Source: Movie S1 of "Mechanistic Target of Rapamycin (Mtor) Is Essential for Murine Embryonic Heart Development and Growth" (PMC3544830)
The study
The authors delete Mtor in mouse heart muscle cells using Cre recombinase driven by the α-MHC promoter, and compare these embryos (CMtorKO) with littermates during gestation.

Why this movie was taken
It is the control recording for the fetal heart ultrasound, paired with a movie of a CMtorKO embryo. Controls in this assay were Mtor fl/+ or Mtor fl/fl without Cre; which one is shown is not stated. The embryo is at E14.5, imaged inside its isoflurane-anaesthetised mother on a heated stage with a 40-MHz transducer. Recordings were made before genotyping. Single greyscale panel, no fluorescent markers; brightness is echo strength. Depth scale at right in mm (about 3 to 9). The green trace below and "BPM 416" are machine readouts; the paper does not say whose heartbeat they show. The bar at the bottom counts 154 frames; the printed acquisition clock runs from 12:01:00 to 12:01:05 PM, about 5 s. The heart is not labelled in the image.

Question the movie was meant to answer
What does the heart of a control embryo look like on ultrasound at this age, and how does it move?

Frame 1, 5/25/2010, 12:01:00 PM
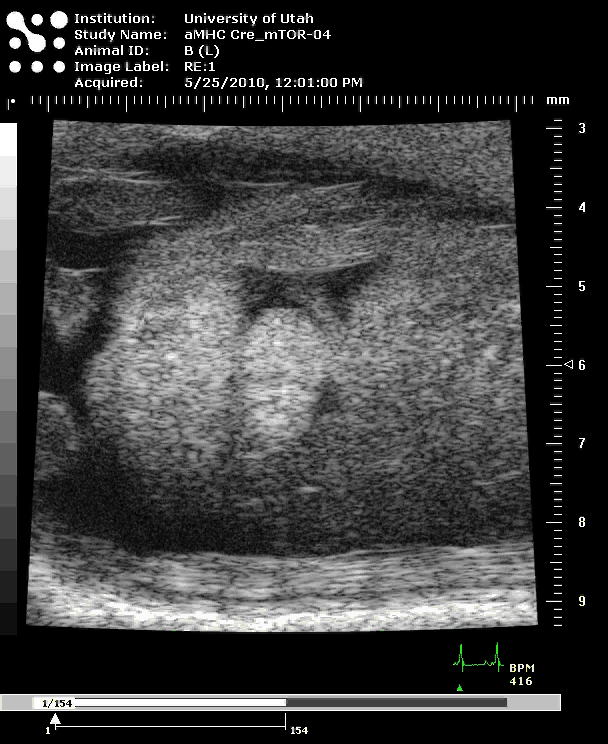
This is an E14.5 mouse embryo in its mother's uterus, at an age when the heart already has four chambers. Its ventricular walls are thickening as cardiomyocytes divide, and it pumps blood through both the embryo and the placenta. Cardiomyocytes contract rhythmically, narrowing the ventricles to eject blood, then relax so they refill. mTOR kinase couples nutrient and growth-factor signals to protein synthesis, growth and proliferation. The study asks whether the developing heart can build and sustain its pump when cardiomyocytes lose mTOR; this control, without Cre, should retain it and sets the reference for shape and motion.

Echo-poor fluid, probably amniotic, surrounds much of the embryo, whose soft tissues scatter sound strongly. An oval, echogenic body about 1 mm wide and just under 2 mm long lies beside a larger echogenic mass and is capped by an echo-poor space. This is my best candidate for the heart, with pericardial fluid around it; blood-filled chambers can look bright at 40 MHz because red cells scatter strongly. I cannot separate wall from lumen, and the larger mass could be liver or another part of the heart.

One still cannot give the beat phase, so rhythmic motion must test this identification. The 416 BPM is probably the mother's, since fetal hearts at this age usually beat more slowly under anaesthesia.

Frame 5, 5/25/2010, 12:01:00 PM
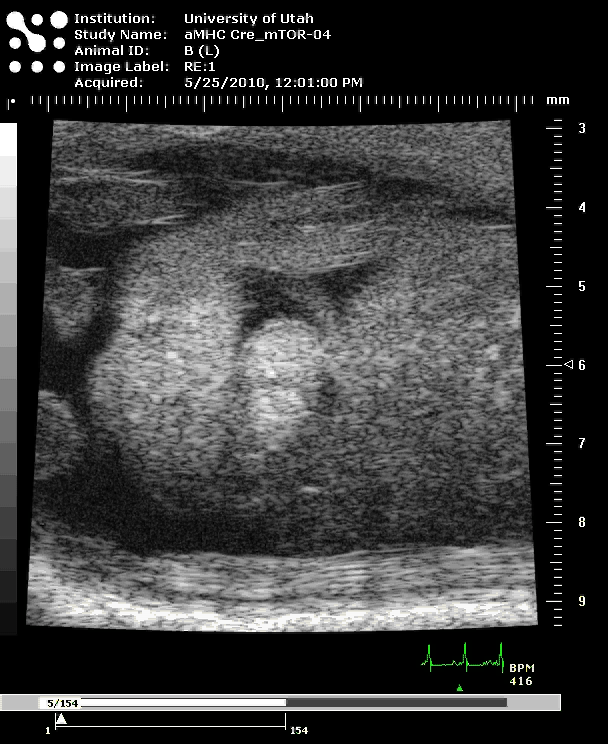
The oval body beside the larger echogenic mass is moving on its own, which strengthens its identification as the heart, and it is probably contracting. Its surface under the fluid cap draws inward by roughly 0.1 mm, mostly within the first two frame steps, then holds. Its deeper half also narrows, and a faint, less echogenic band separates the two halves. A bright spot in the neighbouring mass stays at the same depth, so maternal breathing or whole-embryo movement is an unlikely cause.

Quick inward motion followed by a hold fits ventricular systole: cardiomyocytes depolarise nearly together, calcium activates their myofilaments, and the shrinking chambers eject blood. The two halves could be two chambers with a septum or atrioventricular boundary between them, but no valve or wall is resolved. Re-expansion must follow to confirm the phase.

The electrical trace advances about one full beat, some 0.13 s, while the body has not returned to its starting shape, which supports a maternal source for the 416 BPM.

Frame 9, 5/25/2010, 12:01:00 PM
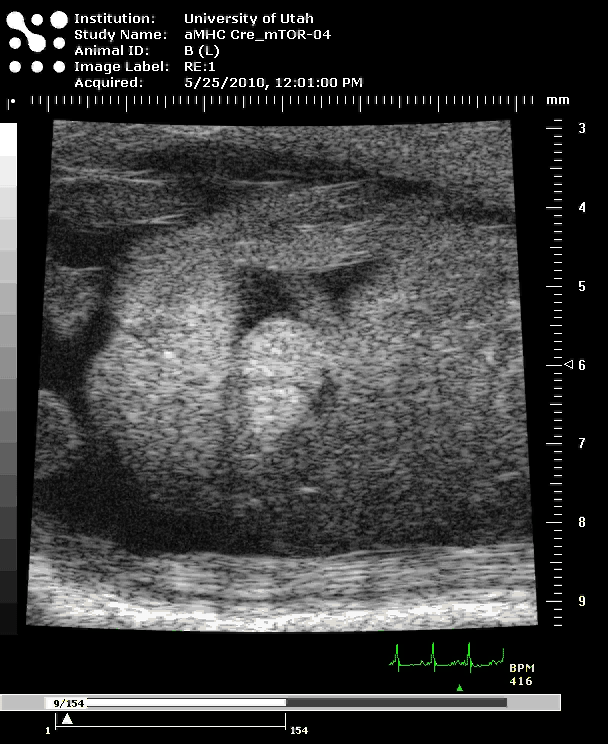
The presumed heart does not re-expand in this interval. Its surface under the fluid cap stays near 5.4 mm depth throughout, extending the earlier hold to roughly 0.2 s. That is long for ejection alone unless the beat is slow, as it can be under isoflurane, so my systolic label is now less secure: the held shape may include the pause and early relaxation that follow contraction.

The only hint of the next phase is small and late. By the last step, the deeper half looks slightly broader, the less echogenic band between the halves fades, and an echo-poor gap along the flank becomes clearer. One chamber may be starting to refill as calcium is pumped back into the sarcoplasmic reticulum and myofilaments let go, but slight rotation through the imaging plane could look the same.

The electrical trace advances about another beat without a matching cycle in this body, again favouring a maternal source.

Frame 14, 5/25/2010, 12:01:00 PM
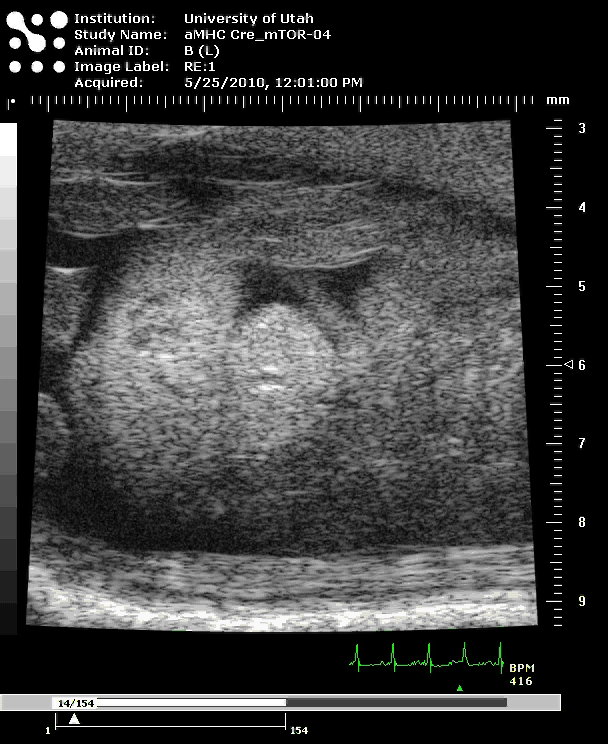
The presumed heart now enlarges, as expected if its ventricular part refills, although the embryo also shifts through the imaging plane. Its section widens from about 1.0 to 1.25 mm, its surface rises from about 5.4 to 5.2 mm depth, and the flank gap closes. My earlier reading of that gap as a sign of refilling looks wrong; it fits the contracted shape better.

The enlargement comes in two steps. A neighbouring lobe first bulges into the fluid cap while the main body stays compact. Within the single last step, about 0.03 s, the lobe disappears and the main body becomes rounded. This suggests a filled atrium contracting and passing blood into a ventricle, but no valve or blood flow is visible.

The two steps deserve different trust. The lobe appears as the adjacent mass changes outline and the surroundings slide, so maternal breathing or embryo movement may simply bring it into the plane. The final exchange is harder to blame on movement, because the tissue beyond the heart changes little in that step. Some of the widening may still come from the shifted plane; repetition of the same sequence would be stronger evidence.

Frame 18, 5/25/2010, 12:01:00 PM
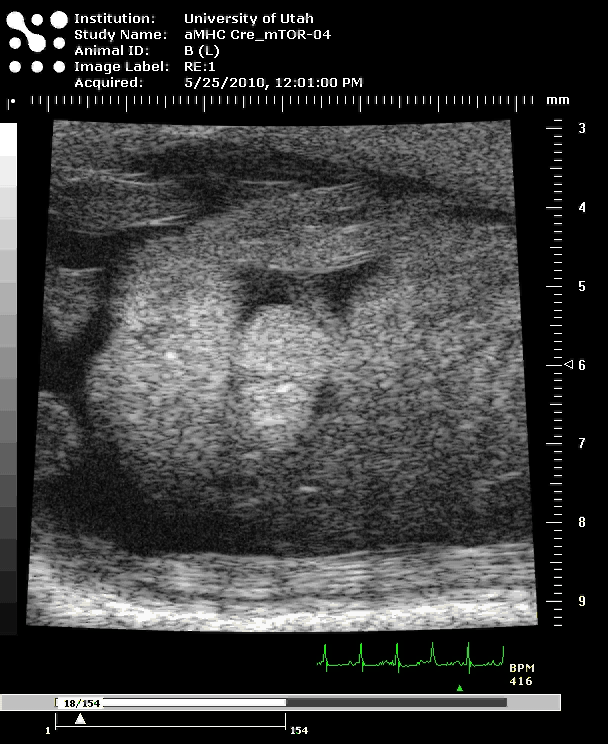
The presumed heart finishes enlarging and then probably starts a new contraction. Its surface rises about 0.1 mm further into the fluid cap, to about 5.1 mm, then sinks to about 5.2 mm as both halves narrow and the flank gap reopens. It has not reached the earlier 5.4 mm compact position, so this phase is incomplete.

The deeper half narrows while the superficial half is still broad and high, as could happen if chambers fill and empty in turn. That difference overlaps with the embryo sliding back to its earlier position, so the plane may exaggerate it. By the last two steps the embryo has nearly settled and the bright spot in the adjacent mass is back, yet the heart's surface keeps sinking. That late part is the better evidence for cardiomyocytes shortening.

The deeper half also becomes more echogenic, perhaps from compacted wall, a change in blood echo or the return of the plane. I cannot say which half is atrium or ventricle without visible valves or flow. The heart passes the same stage of narrowing as at the start of the recording, roughly half a second later, which is much slower than the electrical trace.

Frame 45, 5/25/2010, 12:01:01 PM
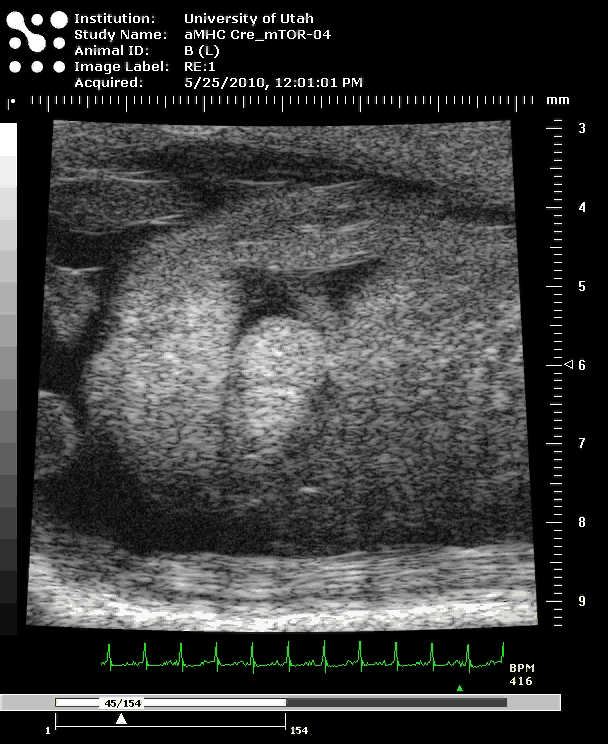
The heart is beating on its own, and then it seems to miss a beat. After finishing its contraction it swells abruptly while the embryo is still: within one frame step both halves broaden and the surface rises about 0.15 mm. It narrows again over about 0.15 s. The adjacent mass keeps the same internal echoes throughout, so it does not share the beat and is probably liver.

A second swelling follows about 0.26 s after the first, as the whole embryo slides, probably with a maternal breath. This one looks larger, and the shifted plane may add to it. The spacing corresponds to about 230 beats per minute. The half-second cycle I described earlier is therefore twice this interval.

A third swelling would be due about 0.26 s later, but the heart stays compact with its surface near 5.4 mm for about 0.3 s, although the embryo is still. Only the deeper half widens slowly, by about 0.1 mm. This fits relaxed ventricles filling passively while no atrial contraction arrives. In other fetal mice the atrial wave dominates ventricular filling, with little passive inflow (PMC3951091), so a relaxed ventricle could stay small during a pause. The quick swellings would then be atrial filling and the slower narrowing ventricular ejection, though no flow is seen.

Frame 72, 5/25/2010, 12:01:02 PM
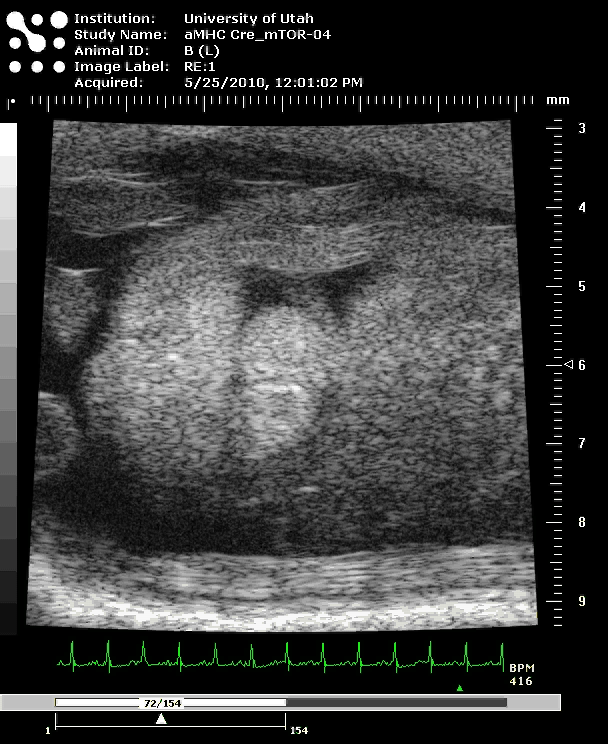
The heart resumes and beats regularly, now also through breaths. It swells four times at intervals of 0.25 to 0.28 s, about 225 per minute and roughly half the electrical rate, so that trace is probably maternal. The first and third swellings coincide with whole-embryo slides, probably breaths. The second and fourth occur while the bright spot in the adjacent mass stays near 5.9 mm and the surroundings are still, so they belong to the heart. The first swelling ends the long pause, and its interval from the swelling before that pause is about twice the usual one, as if one beat had been skipped without resetting the rhythm.

Each swelling takes one to three frame steps, under 0.1 s, and the narrowing that follows lasts about 0.16 to 0.19 s. The surface sinks 0.2 to 0.4 mm, the deeper half tightens and the flank gaps open. A quick atrial push followed by slower ventricular shortening would produce this asymmetry. The second swelling is the smallest, perhaps because the atrium had little time to refill after the large one before it.

A bright line near 6.3 mm sharpens as the heart fills, perhaps a septum or atrioventricular tissue. Nothing suggests weakening.

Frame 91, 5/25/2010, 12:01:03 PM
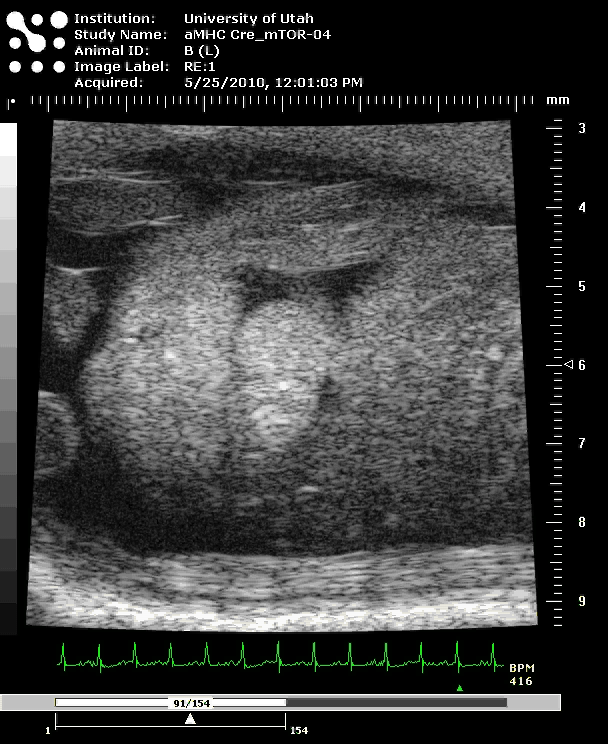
The heart contracts once, misses its next filling, then swells again. It narrows over about 0.16 s to the compact two-part shape. The next swelling is due while the embryo is still, but only the deeper half widens slightly. The body stays compact through a whole-embryo slide, probably a maternal breath, and becomes full only about 0.5 s after the previous swelling, roughly twice the usual interval. The slide comes after the missed time, so it cannot be hiding the beat. A pacemaker impulse may have failed to form or spread, but no fetal electrical signal is recorded.

During the slide the neighbouring lobe bulges into the fluid cap and stays for about 0.15 s while the main body is compact. It recedes just as the main body swells. A breath probably brings the lobe into view, but its exchange with the main body again suits an atrium that fills during the pause and then empties into a ventricle.

From the full shape, with the line near 6.3 mm restored, the heart begins tightening again. The deeper half leads the superficial half by only one or two frames, about 0.03 to 0.06 s. Spreading excitation or twisting through the imaging plane could explain so short a lead.

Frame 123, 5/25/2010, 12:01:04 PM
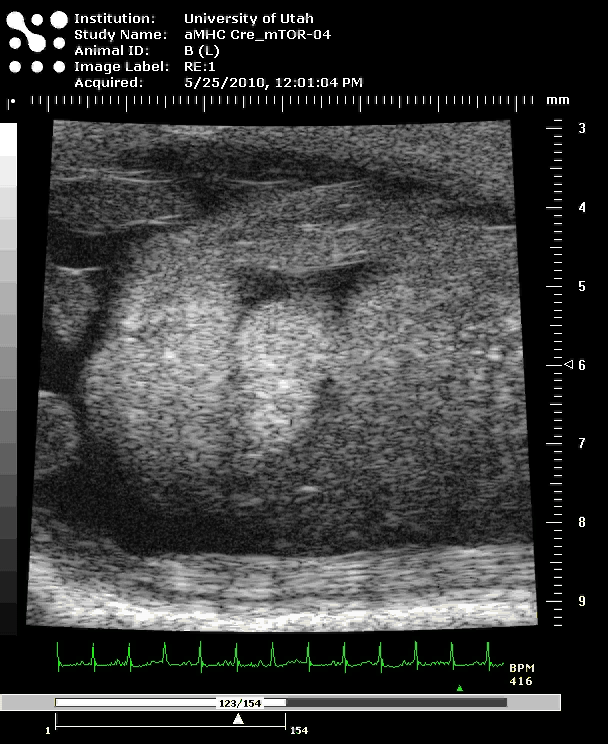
The heart keeps the same underlying beat, with another gap. It reaches the compact shape, swells about 0.25 s after the previous filling while the embryo is still, narrows, and swells again about 0.24 s later during a whole-embryo slide, probably a breath. The first of these swellings is small, as was the second in the earlier run, which suggests that a beat following closely on a large filling has less blood to receive.

After the second narrowing the next filling does not come. The body stays compact for about 0.3 s; it is motionless apart from a slow widening of the deeper half when the beat is due, and the next slide begins only afterwards. It then swells fully, about 0.55 s after the last filling. The interval is again close to two beats at about 240 per minute, so a whole cycle seems to have dropped out, including the atrial push if the quick swelling is that push.

The neighbouring lobe appears in both slides while the main body is compact, and each time it disappears as the main body swells, within a frame in the first slide. This repetition strengthens the reading of an atrium emptying into a ventricle, although I see it only when a breath shifts the plane.

The heart ends in early contraction, at its usual size and with the fluid cap unchanged.

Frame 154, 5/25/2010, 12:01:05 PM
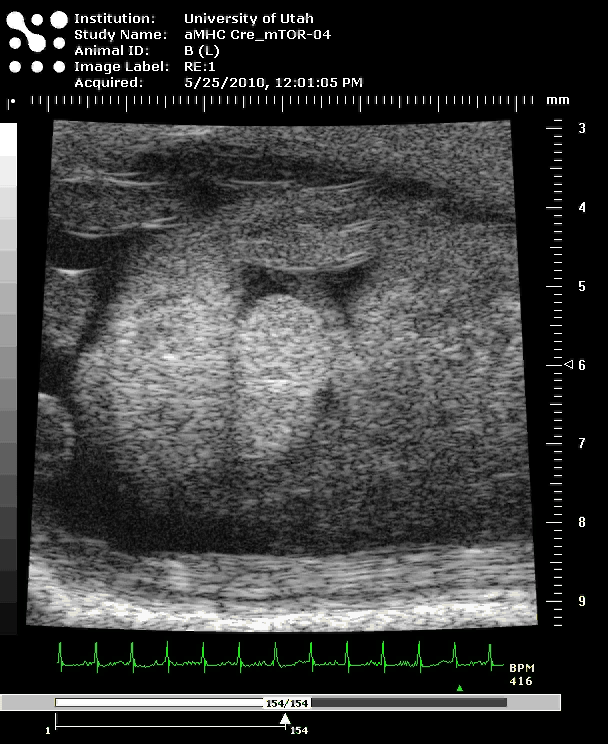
The heart completes three contractions and fills a final time, with the same beat and one more gap. It narrows, swells slightly about 0.25 s after the previous filling while the embryo is still, narrows again, and swells more fully about 0.26 s later as a whole-embryo slide ends. Those intervals match about 235 beats per minute. After the third narrowing it stays compact for about 0.3 s. The embryo is still when the next filling is due, yet only the deeper half widens, slowly. The full shape returns about 0.56 s after the previous filling, close to two beats.

During both slides the neighbouring lobe stands in the fluid cap while the main body is compact, then vanishes as the main body swells. An atrium emptying into a ventricle remains the best explanation, with slow ventricular shortening after each quick filling. The slides themselves recur every 0.56 s or so, about 108 per minute, as expected for breathing, and should not be counted as heartbeats.

The embryo's outline has not quite settled back at the end, so an altered plane may exaggerate the final fullness.

Across the recording, this control heart fills and contracts repeatedly and recovers its size, with no visible weakening or lasting fluid change. Its rhythm is grouped, with missing beats; ejection itself remains unresolved.

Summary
Cardiomyocytes shorten together when calcium activates their myofilaments, then relax as it is removed, so the chambers alternately eject and fill. This control, without Cre, should retain mTOR and so its normal growth programme. The heart lies beside a larger mass that does not share its beat and is probably liver. It alternates between a compact two-part shape (frames 9 and 45; surface near 5.4 mm) and a fuller one (frames 74 and 122; about 5.1 to 5.2 mm).

The surface rises fourteen times in 5 s, at about 0.5, 0.7, 1.0, 1.5, 1.8, 2.1, 2.3, 2.8, 3.1, 3.3, 3.9, 4.1, 4.4 and 4.9 s. Within each run of beats the interval is about 0.26 s (roughly 230 per minute). Four longer intervals, each about twice that, lower the average to about 175. The quick rise probably marks atrial filling and the slower fall ventricular ejection. The pauses stay compact with slow widening of the deeper half, which fits relaxed ventricles awaiting an atrial push: in other fetal mice the atrial wave dominates filling (PMC3951091). Whole-embryo slides, probably maternal breaths, recur separately about every 0.56 s (108 per minute). The heart shows no lasting change over 5 s.

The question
The movie answers the question partly. The control heart appears as an echogenic body roughly 1 mm wide and nearly 2 mm long, under a small echo-poor space that is probably pericardial fluid. Its surface travels about 0.2 to 0.4 mm per beat, and several beats occur while the embryo is still (frames 22, 56, 74, 96 and 129), so the motion is the heart's own. Strength does not visibly decline. In the paired CMtorKO movie the heart beats regularly but slower, about 114 per minute, within far more fluid; one embryo of each kind cannot attribute the rate to genotype. Wall thickness, valves and ejection are unresolved, chamber identity is inferred, and breathing distorts some amplitudes. The 416 BPM trace runs faster than the heart and is probably maternal.

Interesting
1. Beats group in threes or fours, with expected rises missing near 1.2, 2.6, 3.6 and 4.6 s. The embryo is still at those moments, so breaths are not hiding them. Because the quick filling is missing too, the block may lie at the pacemaker or its exit rather than between atrium and ventricle, perhaps under isoflurane. A premature atrial beat that failed to conduct is another possibility. The grouping is clear; its cause is not. Pulsed Doppler of inflow and outflow would distinguish these.

2. A neighbouring lobe enters the fluid cap near 0.4, 2.7, 3.2, 3.7, 4.3 and 4.8 s, always during a slide while the main body is compact, and vanishes as that body swells. In the slides near 1.0, 1.5 and 2.1 s the body is already full and the lobe is absent, so the plane alone does not explain it. An atrium emptying into a ventricle fits well, and my confidence is moderate. Respiratory-gated imaging with Doppler would test it.

3. The first filling after a pause is large and the next one small (frames 48 and 56, 89 and 96, 122 and 129). A longer wait may let the atrium collect more blood, or the breath near the first may exaggerate it; confidence is moderate for the pattern and low for the cause. The two halves fill and narrow nearly together, the deeper leading by about 0.03 s, so I see no clear transfer between them. Optical mapping of explanted hearts could give activation order.

